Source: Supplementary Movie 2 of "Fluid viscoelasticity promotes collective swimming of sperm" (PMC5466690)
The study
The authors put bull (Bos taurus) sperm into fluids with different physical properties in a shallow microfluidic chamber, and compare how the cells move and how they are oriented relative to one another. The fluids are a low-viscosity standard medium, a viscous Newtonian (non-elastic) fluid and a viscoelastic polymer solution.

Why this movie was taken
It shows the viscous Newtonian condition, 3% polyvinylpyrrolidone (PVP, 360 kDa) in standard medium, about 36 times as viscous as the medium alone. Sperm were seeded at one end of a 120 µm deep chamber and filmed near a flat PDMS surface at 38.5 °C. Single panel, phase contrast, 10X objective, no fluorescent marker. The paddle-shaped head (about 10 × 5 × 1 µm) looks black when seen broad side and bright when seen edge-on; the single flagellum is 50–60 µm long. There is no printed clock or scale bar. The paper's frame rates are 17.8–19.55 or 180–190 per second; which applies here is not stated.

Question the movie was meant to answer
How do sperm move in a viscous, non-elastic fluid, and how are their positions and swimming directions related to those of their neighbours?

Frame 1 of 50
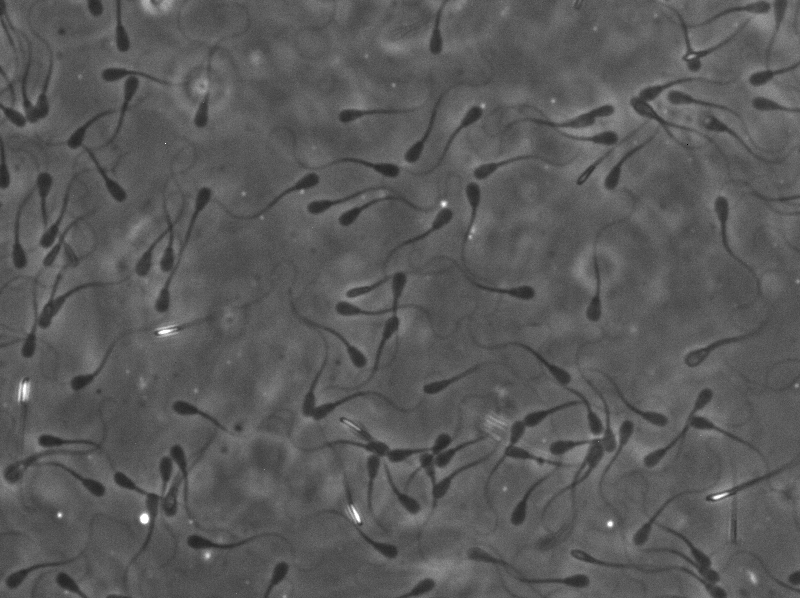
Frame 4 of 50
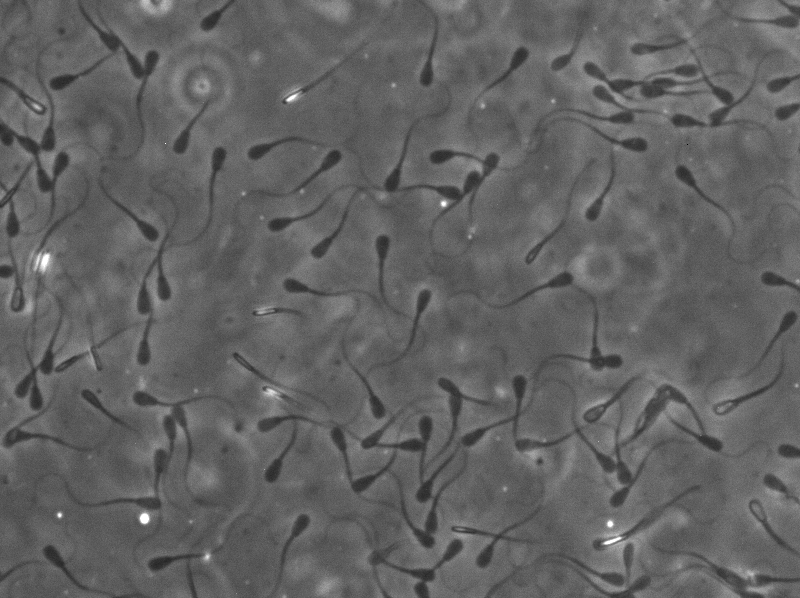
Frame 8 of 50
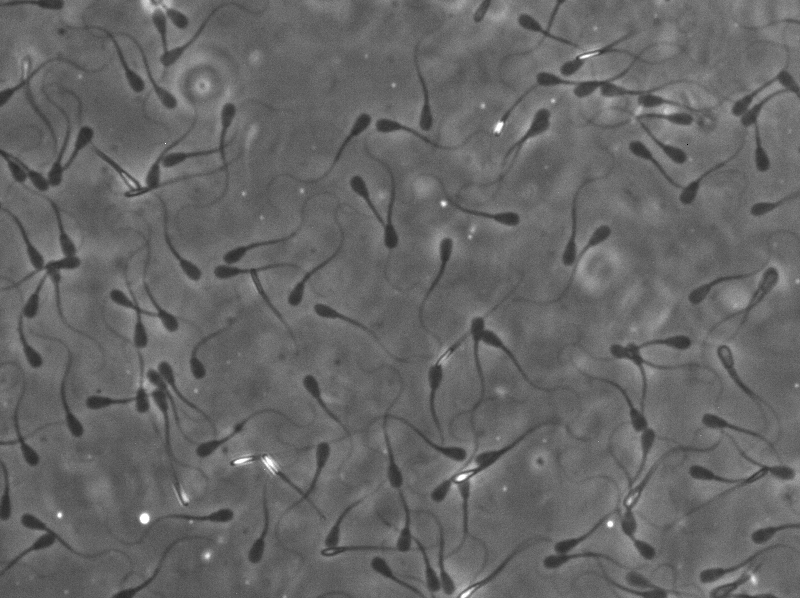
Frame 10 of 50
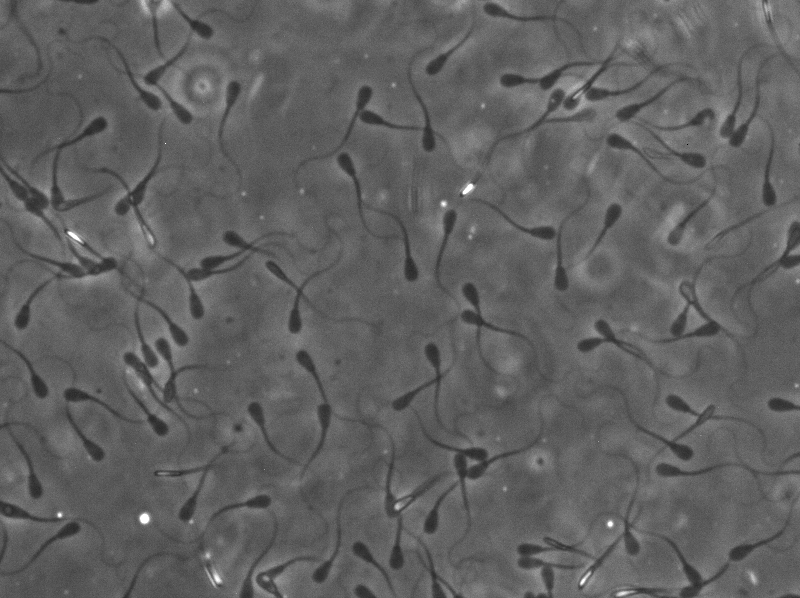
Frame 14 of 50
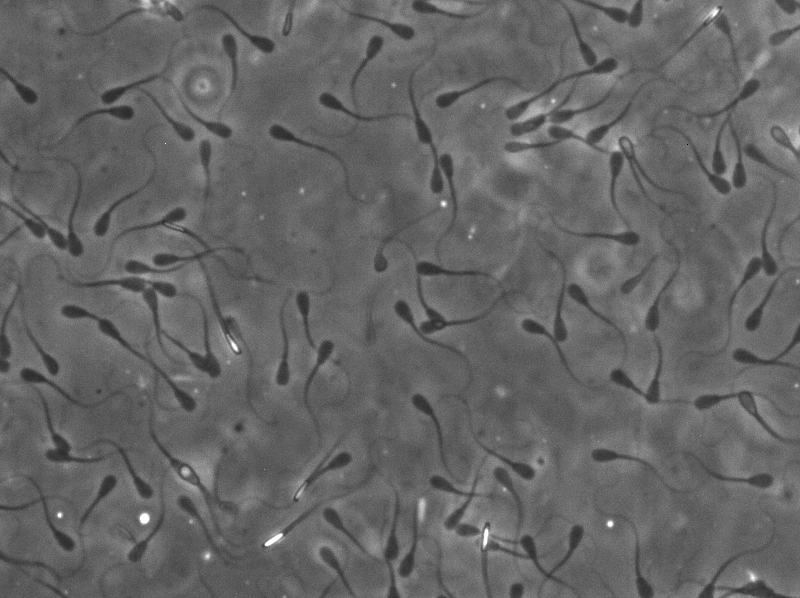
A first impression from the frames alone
A Newtonian viscous fluid still shows weak, very short-range alignment. The closest neighbours share an axis, and less often a direction: the mean agreement recorded in the summary is about 0.4 below 7 µm, 0.10 at 7-10 µm and near zero beyond 15 µm, while the companion standard-medium movie shows none that is positive. So PVP may not be a plain null condition: viscosity may promote contact-scale order, with elasticity extending its range. Inference: slower flat swimmers with long overlapping flagella may align sterically or by near-field flow, as elongated self-propelled bodies do. Selection could also produce the effect, because parallel cells spend longer close together than crossing ones.

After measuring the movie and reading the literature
Close sperm align weakly in viscous fluid
In one movie of bull sperm in a thick, nearly non-elastic fluid, cells about one head-width apart point the same way more often than chance, an effect the source paper already plots and calls slight; whether the cells turn or hold one another in line is not settled.

Do bull sperm in a viscous, nearly non-elastic fluid share direction with their closest neighbours, and do they interact?

In the one PVP movie they do share direction, weakly. Pairs 4.6-7 µm apart have mean cos +0.34 [0.21, 0.48] (231 pair-frames, 50 frames), falling to +0.12 at 7-10 µm, +0.09 at 10-15 µm and zero beyond 20 µm; both halves of the movie agree. Standard medium gives +0.02 [-0.07, 0.10] (379 pair-frames). Viscoelastic fluid gives +0.36 with a longer tail.

Three corrections to the first reading follow. The shared-axis signal at contact is mostly a detection limit: superposed unrelated frames, in which cells cannot interact, give axial +0.24 against +0.33 real, but no same-direction excess. Standard medium also shows positive axial values, so 'none positive' holds only for direction. Below 4.6 µm heads overlap and the polar value is zero.

Selection by dwell time alone fails as a rival. In a steady field of independent cells longer dwell is offset by rarer encounters (established reasoning), and cells paired across time show no alignment.

Whether cells hold or turn each other is unsettled. Forty-four close pairs within 30° (24 independent groups) ended at 18° after four frames, against 30° for time-shifted virtual pairs. But when superposed movies went through the same detector and tracker, non-interacting pairs ended at 23 ± 3° (n=32), so much of that gap is tracking bias. The same null weakens the apparent convergence from 30-60° (24 of 35 real pairs fell, 31 of 54 null). Mean cos did not change over whole encounters (n=49), and the PVP-standard contrast is not robust once travel is matched. Staying close is better supported: 45% of real pairs remained within 10 µm, against 12% of the tracked null, although the time-shift null separates clearly only at six frames.

An interaction remains the likeliest cause of the equal-time alignment; steric contact, near-field flow, flat confinement and PVP's small residual elasticity (Supplementary Fig. 1B) are not separable.

The core finding is in the source paper: correlation lengths of 0.7, 5.8 and 15 µm in the text, the PVP curve in Fig. 2a, and a supplement sentence ascribing the 'slight increase' in PVP to slithering and collisions. Its cluster count shows no PVP excess (20% against 21%). Paired slithering bull sperm were also known (PMC4667638). What is added is a pair of nulls and a caution about axial measures at contact. Score low.

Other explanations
1) Detection artefact: produces axial +0.14 to +0.24 at 4.6-7 µm from non-interacting cells and explains most of the contact axis signal. No polar signal, so about 5% for the polar part.
2) Tracking bias: shown to account for roughly half the apparent heading retention and part of the convergence. Does not touch the equal-time alignment, which uses no tracks.
3) Selection by dwell time: independent cells give zero equal-time correlation; alone, about 5%. A retention of parallel neighbours by contact or flow is itself an interaction and stays open.
4) Shared drift or local bias: time-shift null near zero, no polar order beyond 20 µm; about 5%.
5) Flat confinement rather than viscosity as such: more than 65% of sperm in PVP slither within 1 µm of the wall, rolling cells swim about 5 µm away and collide less. The authors' account; fits, about 60%; not separable here.
6) Residual elasticity of PVP: Supplementary Fig. 1B shows its storage modulus rising from about 0.003 to about 1 Pa across the tested range, though below mucus. 'Non-elastic' is approximate; about 10%.
7) Density: 87 against 77 heads per frame, too similar to explain +0.34 against +0.02 (inference).

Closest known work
PMC5466690 (source; opened): same condition, same measure, about 6 µm range, slithering/collision explanation. Left as new: only the nulls, and the finding that the axial part is mostly detection.
PMC4667638 (opened by keyword), nearest outside: slithering bull sperm within 1 µm of a wall synchronise in pairs and groups up to 15 µm apart, 212 of 526 cells against 4 of 1,100 in bulk. Differs: flagellar synchrony, no correlation against distance, no PVP comparison in the bull passages read.
PMC6197292 (opened by keyword): simulated human sperm align more at close range in a viscous, weakly elastic medium than in watery medium.
PMC5908526 (opened by keyword): simulated planar sperm cluster with aligned flagella through hydrodynamics and steric contact.
PMC9535079 (opened by keyword): clusters in viscoelastic fluid; passages returned held no PVP comparison.
PMC9591104 (abstract only, a check, not opened): viscosity did not influence bull sperm bundling; a different measure.

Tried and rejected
Claim withdrawn after the last check: that PVP pairs demonstrably retain heading. The time-shift null supported it, but the tracked composite null reproduced about half the effect. Active convergence from 30-60° was dropped as a claim for the same reason. Dwell-time selection alone, detection artefact for the polar part, and local bias were rejected. The full-resolution filter over all frames did not finish and was replaced. Pairs below 4.6 µm are unusable: the detector nulls give axial about -0.2 to -0.4 there.

